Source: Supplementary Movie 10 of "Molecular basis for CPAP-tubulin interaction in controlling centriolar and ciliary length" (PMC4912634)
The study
The authors examine how the centrosomal protein CPAP interacts with tubulin through its PN2-3 domain, and whether this matters for microtubule-based structures. They use purified proteins, human cells and flies.

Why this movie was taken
It belongs to a set of four cell-free microtubule polymerization assays: buffer only, wild-type PN2-3EX, and two point mutants. This one has the F375A mutant of PN2-3EX, a human CPAP fragment (amino acids 121-1060). The assay contains 15 µM GTP-tubulin from brain; wild-type PN2-3EX was used at 1 µM, and the mutant dose is not stated separately. GFP-tagged EB1 was used to trace growing plus ends and should be the green signal. The red filaments are presumably fluorescently labelled microtubules; the dye is not stated. One TIRF field, recorded within 5 min after protein addition; the frame interval is not given and there is no printed clock. Scale bar 10 µm. The yellow arrowhead was added by the authors. The identification rests on caption and file order; no label in the frames names the protein.

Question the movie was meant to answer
What happens to microtubule length and to the filament ends over time with this mutant fragment present?

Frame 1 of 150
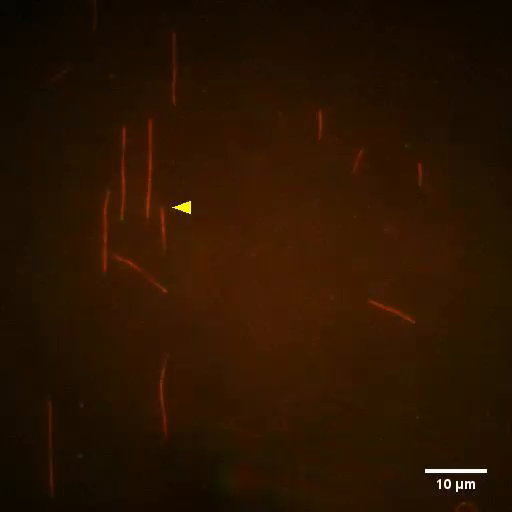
This is a cell-free system in which microtubules exchange αβ-tubulin with a pool of free GTP-tubulin. A microtubule's plus end normally adds GTP-tubulin and keeps a stabilising GTP cap while hydrolysis converts the older lattice to GDP; losing that cap triggers rapid shortening. EB1 recognises the young lattice just behind a growing plus end, so a GFP-EB1 comet reports active growth and its loss means growth has paused or reversed. CPAP, which helps set centriole length, binds tubulin through PN2-3, and in other work this domain covers the outward face of β-tubulin, the surface exposed at the plus end. F375 lies in that tubulin-binding region, so the F375A mutant tests whether weakened contact leaves ends free to grow.

About a dozen microtubules are already assembled, from roughly 4 to 16 µm long, and the one the authors mark is about 7 µm. The haze between them probably includes unpolymerised labelled tubulin. EB1 signal is sparse: a faint spot sits at the lower end of one long microtubule near the marked one, suggesting a growing plus end, while most other ends show no clear comet. Polarity and growth cannot be judged from one frame, so these lengths are the baseline.

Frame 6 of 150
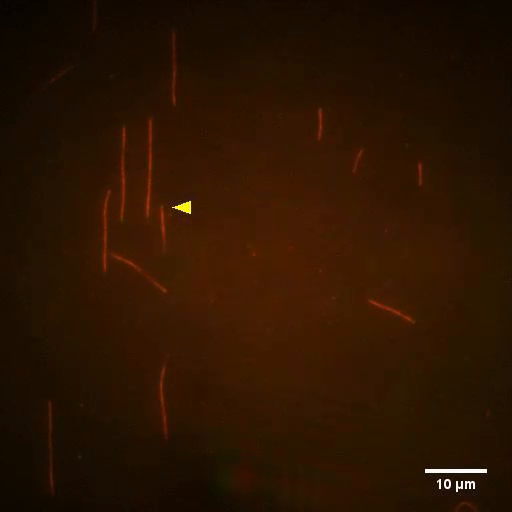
Tubulin addition and loss are close to balance at the microtubule ends, and no microtubule shortens. The marked microtubule acquires an EB1 spot on its arrowed end by the close of the interval, as that end edges outward by at most 0.2 µm. The pairing suggests a small GTP-lattice region has just formed on a plus end, with the F375A fragment leaving it able to accept tubulin, but the gain is too close to the resolution limit to settle polarity. The other ends, including both ends of the oblique microtubule below, show no change that can be separated from noise.

The neighbouring microtubule keeps its EB1 spot at the lower end for most of the interval, though the spot weakens, and that tip barely advances. The short upper-right microtubule also carries faint EB1 at its upper end. Weak EB1 fits small or fluctuating GTP-lattice regions. The faint microtubule at the upper left becomes easier to see over a longer stretch, probably by settling closer to the glass.

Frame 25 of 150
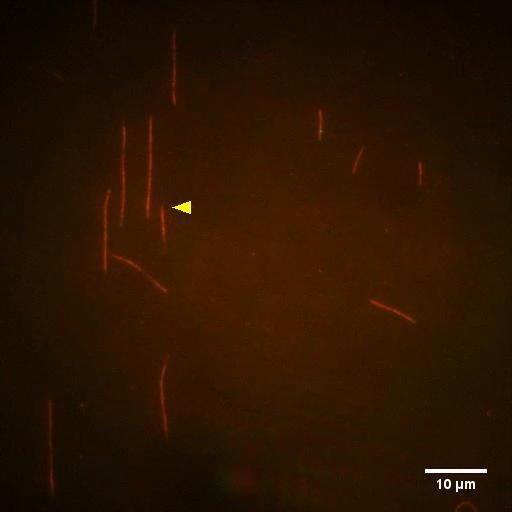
The microtubules now behave individually. The second long microtubule, to the left of the marked one, extends its lower end steadily by about 0.8 µm, with EB1 riding on the tip until late in the interval and its upper end fixed. This is probably a slowly growing plus end, so the mutant does not block all growth. The new lattice is fainter than the body of the filament, as expected if the microtubules grow from brighter, stable seeds.

The marked microtubule shows a clear EB1 spot on its arrowed end around frames 16–23, while the tip edges out by only 0.2–0.3 µm and then slips back. A GTP-lattice region forms there without supporting lasting growth. Its opposite end is faint and comes and goes, probably because it is bending through the thin TIRF layer, so a loss of tubulin there cannot be established.

A short microtubule at the upper right gains a strong EB1 patch from about frame 14, over a micron inside its lower end. It stays in place, so it is probably lattice binding rather than a growth comet. The faint upper-left microtubule swings from one diagonal to the other between frames 18 and 25 and shows less of its length, so it is loosely tethered and tilting out of the TIRF layer rather than simply depolymerising.

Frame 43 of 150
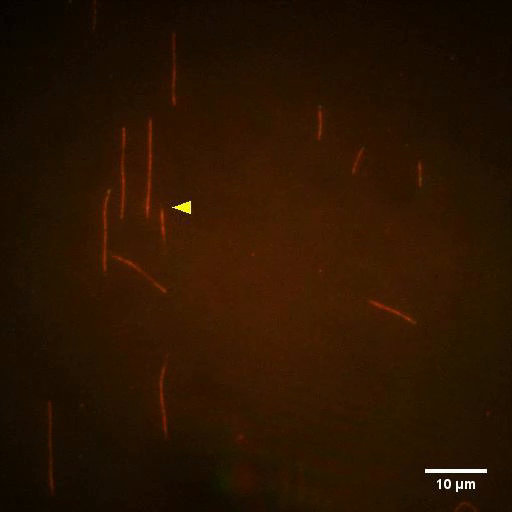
Growth at individual ends is still reversible. The second long microtubule loses about 1 µm from the lower end that had been growing, within a few frames early on, and then holds its length without visible EB1 at the tip. Slow growth followed by abrupt loss is a small catastrophe: the GTP cap probably fails, the new lattice falls away, and shortening stops at the stable body of the filament.

EB1 marks several other places. The short upper-right microtubule keeps EB1 on its upper end while that end gains about 0.5 µm and the lower end stays fixed, so the upper end is probably plus. Its earlier patch along the lattice fades. The short microtubule farthest to the right takes up strong EB1 from about frame 34, roughly 1 µm inside its lower end, with no change in length yet. The marked microtubule's arrowed end flashes EB1 again near frame 33 without net growth.

The faint upper-left microtubule keeps swinging about, then leaves the TIRF layer by the end of the interval, which favours movement over depolymerisation. The lower central microtubule's brief extra length probably has the same cause.

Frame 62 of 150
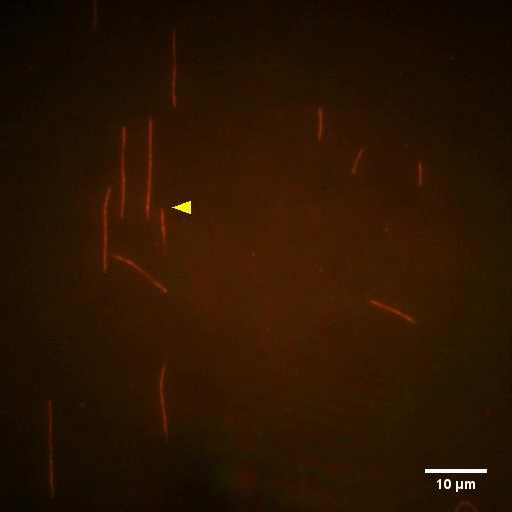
Individual ends are cycling between short growth and short loss. The second long microtubule shows a full cycle: its lower end regains about 0.5 µm with an EB1 spot at the tip, then loses EB1 and falls back to about its starting length. Growth with EB1 followed by retreat without it strengthens the case that this is a plus end. The GTP-lattice was probably rebuilt and then lost, with the shortening again halted at more stable lattice.

The short microtubule farthest to the right does the same. The EB1 that sat inside its lower end moves onto the tip near frame 48, the tip grows out by about 0.5 µm, and by frame 62 EB1 is gone and most of the gain is lost. The short upper-right microtubule sheds about 0.5 µm from its upper end as its EB1 dims.

The marked microtubule's arrowed end slips back by about 0.2 µm early on and shows only a brief EB1 signal near frame 52, while its opposite end fluctuates. The lower-left microtubule keeps its length, but an EB1 spot appears along its lattice from about frame 58. The mutant thus still permits EB1-associated addition, but without the matching control this cannot show how much it restrains growth.

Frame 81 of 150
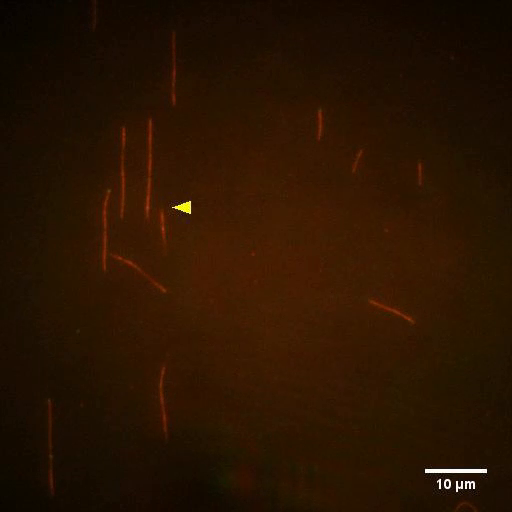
Tubulin exchange nearly balances at most free ends, but one growing end now travels along another filament. The EB1 spot inside the lower-left microtubule moves about 0.8 µm toward that filament's upper end, and the lattice it has passed becomes brighter. This is what a second microtubule would do if its plus end were growing alongside the first, so the spot is probably a true growth comet. The lower-left filament's own ends keep their positions.

The oblique microtubule below the marked one first dips slightly at its upper-left end and then recovers, finishing up to 0.5 µm longer while its opposite end stays fixed. No convincing EB1 accompanies it, so a flexible tip settling into the TIRF layer is as likely as tubulin addition.

The curved microtubule at the left of the cluster finishes with an EB1 spot at its upper end but gains no length, so EB1 binding alone does not show sustained growth. EB1 also lingers on the upper end of the short upper-right microtubule and the lower end of the tilted one beside it, again with little net growth. The marked microtubule's arrowed end stays put, while its faint opposite end only fluctuates.

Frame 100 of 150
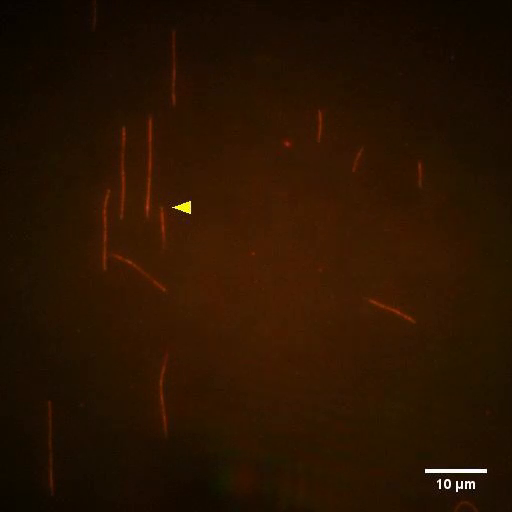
The second microtubule lying along the lower-left filament reaches the end of its growth. Its EB1 comet advances a further 0.7 µm or so, for about 1.5 µm in all, then fades after about frame 92. The added lattice is still there, but with no cap signal left on it.

The second long microtubule repeats its earlier cycle. EB1 appears at its lower tip as that tip edges outward by a fraction of a micron, then disappears as the tip abruptly retreats. The short upper-right microtubule likewise gains about 0.3 µm at its EB1-bearing upper end and gives it back, while its lower end creeps outward with brief EB1. The short microtubule farthest to the right also shows bright EB1 at its lower end near frame 95 and finishes slightly longer there.

The marked microtubule extends its arrowed end by only about 0.2 µm, with EB1 there near frame 95, so a small GTP-lattice region has re-formed without clear growth. The lower central microtubule's upper tip looks up to 2 µm longer but comes and goes, probably by bending through the TIRF layer. Newly added lattice is lost in small catastrophes, while every bound filament keeps its stable body, so the mutant permits intermittent growth without net collapse.

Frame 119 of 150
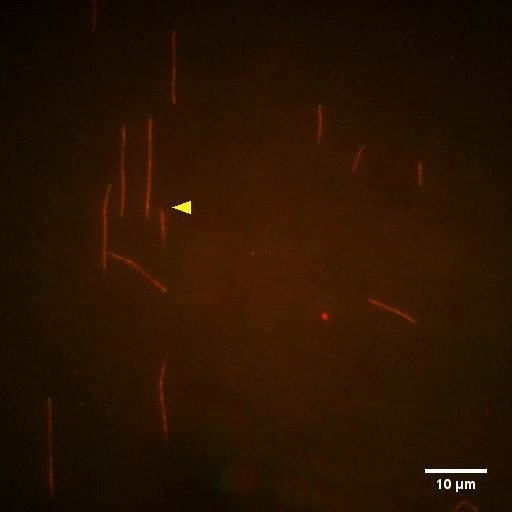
Tubulin addition is now clearest on other microtubules. The curved microtubule at the left of the cluster extends its upper end faintly by about 0.7 µm, with EB1 at the tip, while its lower end stays nearly fixed. EB1 marked this end earlier without growth, so the pairing now supports it as a plus end with a renewed GTP-lattice region. The short upper-right microtubule gains about 0.6 µm at its upper end and finishes with a clear EB1 spot. Its lower end also creeps outward by about 0.3 µm, with EB1 there near frame 110, so both ends are probably adding tubulin, the lower one more slowly as expected of a minus end.

The second microtubule along the lower-left filament loses its added lattice within a few frames after frame 100, following the loss of its EB1. It then regrows from about the same place with a new EB1 spot, so its growth also ends in catastrophe and restarts from stable lattice.

The marked microtubule's arrowed end slips back by 0.2 µm at most and loses most of its EB1, probably because the small cap was not maintained. With the mutant present, EB1-positive growth continues at a few ends but remains short-lived.

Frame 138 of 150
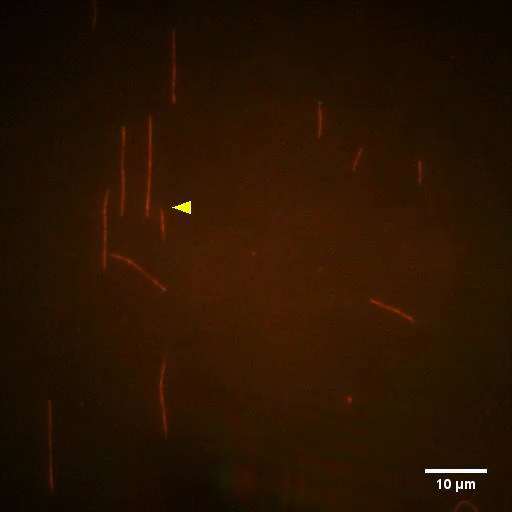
Small GTP-lattice regions still form and disappear at individual ends, so growth stays reversible. The short upper-right microtubule gives the longest-lasting growth at a free tip: its upper end continues to gain, by about 0.5 µm in this interval, with EB1 coming and going at the tip. Near frame 130 its lower end abruptly loses 0.5–0.8 µm, giving back the length it had slowly added. Plus-end growth with an independent catastrophe at the minus end could explain this.

The second long microtubule repeats its cycle: its lower tip advances roughly 0.3 µm with EB1, then loses EB1 and returns to about its starting length. The curved microtubule's upper end likewise loses its EB1 and its recent faint extension. The second microtubule along the lower-left filament advances a little further before its EB1 fades again.

Faint EB1 briefly marks the lower-right end of the oblique microtubule, which advances by only about 0.2 µm, so that end may be plus.

The marked microtubule's arrowed end shows only a fluctuation of about 0.3 µm. With the mutant present, growth remains possible but limited, and what is lost is new lattice rather than whole filaments.

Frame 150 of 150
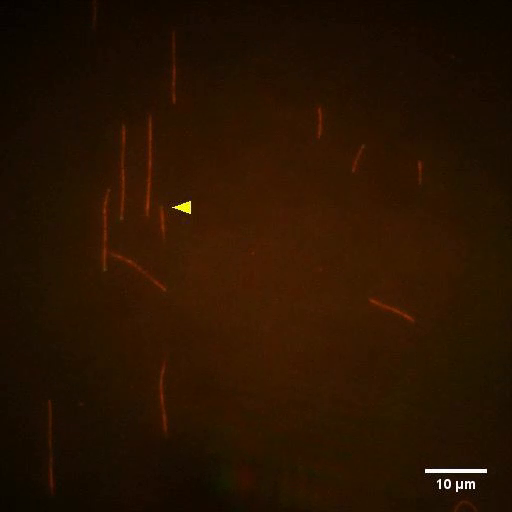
Small GTP-lattice regions re-form at several tips as the recording ends, so tubulin addition and loss are still cycling. The second long microtubule again extends its lower tip by about 0.5 µm with EB1. The marked microtubule regains about 0.3 µm at its arrowed end, possibly a resumption of plus-end growth, although EB1 there is hardly detectable. The tilted short microtubule at the upper right gains 0.3–0.4 µm at its upper, EB1-bearing end, and its lower end carries EB1 as well, so its polarity stays open. Its neighbour, the short microtubule that grew last interval, loses its EB1 and 0.3–0.6 µm from its upper end.

Faint EB1 now marks the lower tip of the curved microtubule, which barely advances, so my plus-end assignment to its upper end is less secure.

The bound filaments keep their bodies to the end, and only short lengths of added lattice are lost. Microtubules with the mutant present make short, reversible gains rather than sustained elongation. Whether F375A relieves a restraint on growth needs the buffer and wild-type movies.

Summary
In this cell-free system, GFP-EB1 marks young GTP-like lattice at growing microtubule ends, usually the plus end. Frames are the only clock, all within 5 min of protein addition. About a dozen microtubules, roughly 4–16 µm long, were present at frame 1.

Several ends repeat one cycle: slow growth with EB1, then abrupt loss back to about the same place. The second long microtubule grew about 0.8 µm at its lower end (frames 6–25), lost it by frame 33, and repeated smaller cycles through frame 150. The short far-right microtubule grew and lost about 0.5 µm (frames 48–62). The longest run was about 1.5 µm, by an EB1 comet travelling along the lower-left filament (frames 58–92); the lattice behind it disappeared soon after frame 100. The short upper-right microtubule gained about 1 µm at its upper end between frames 100 and 138, then lost part of it. The marked microtubule's arrowed end flashed EB1 near frames 6, 20, 33 and 95 but moved only 0.2–0.4 µm.

These are small catastrophes of newly added lattice. Bound filaments kept their bodies. The loosely tethered upper-left microtubule swung about and was gone by frame 44, probably by leaving the TIRF layer. The field shifted by about 0.15 µm, so gains of 0.2 µm or less are insecure.

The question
The movie answers this partly. With F375A present, most microtubules finish close to their starting lengths. Ends still gain tubulin with EB1, usually by less than about 1 µm, and then give it back (compare frames 6, 25, 33 for the second long microtubule; 47, 52, 62 for the far-right one; 100, 119, 138, 150 for the upper-right one). The marked microtubule shows no clear net gain at its arrowed end. The mutant therefore does not abolish growth.

In the companion fields, buffer and wild-type fragment also give short EB1-tipped growth and retreat, up to about 1.3 and 1.5 µm at the most active tips. EE343RR gives longer growth, more than 3 µm at its marked end. Growth with F375A is thus no greater than in those two fields, and this comparison gives no sign that F375A relieves a restraint. One field per condition is weak evidence, and rates need the frame interval and mutant dose.

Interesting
The second long microtubule returns repeatedly to about the same length. New lattice is fainter than the body, and in the EE343RR field a faint extension grows from a bright segment and shortens back to it. Stable seeds are therefore the likely stopping points. I am fairly sure of the return, moderately sure of the cause. Distinctly labelled seeds would test whether the stopping point is the seed boundary.

EB1 marks both ends of some filaments: the curved one (upper at frames 81 and 119, lower at 150) and the short upper-right one (upper at 119, lower near 110, when both ends were lengthening). Minus ends may also be growing slowly, or EB1 may bind transiently. Confidence is moderate for the upper-right filament and low for the curved one. Polarity-marked seeds and a plus-end-directed kinesin would identify the ends.

Not all EB1 inside a filament means the same. The spot in the lower-left filament moves, leaves brighter lattice behind it and restarts from nearly the same place, which fits a second microtubule growing alongside. The patch inside the short upper-right microtubule (frames 14–30) stays put and could be a GTP-like island, lattice repair or nonspecific binding. Adding tubulin of a second colour would show whether new subunits enter there, and an EB1 mutant unable to bind microtubules would control for nonspecific signal.

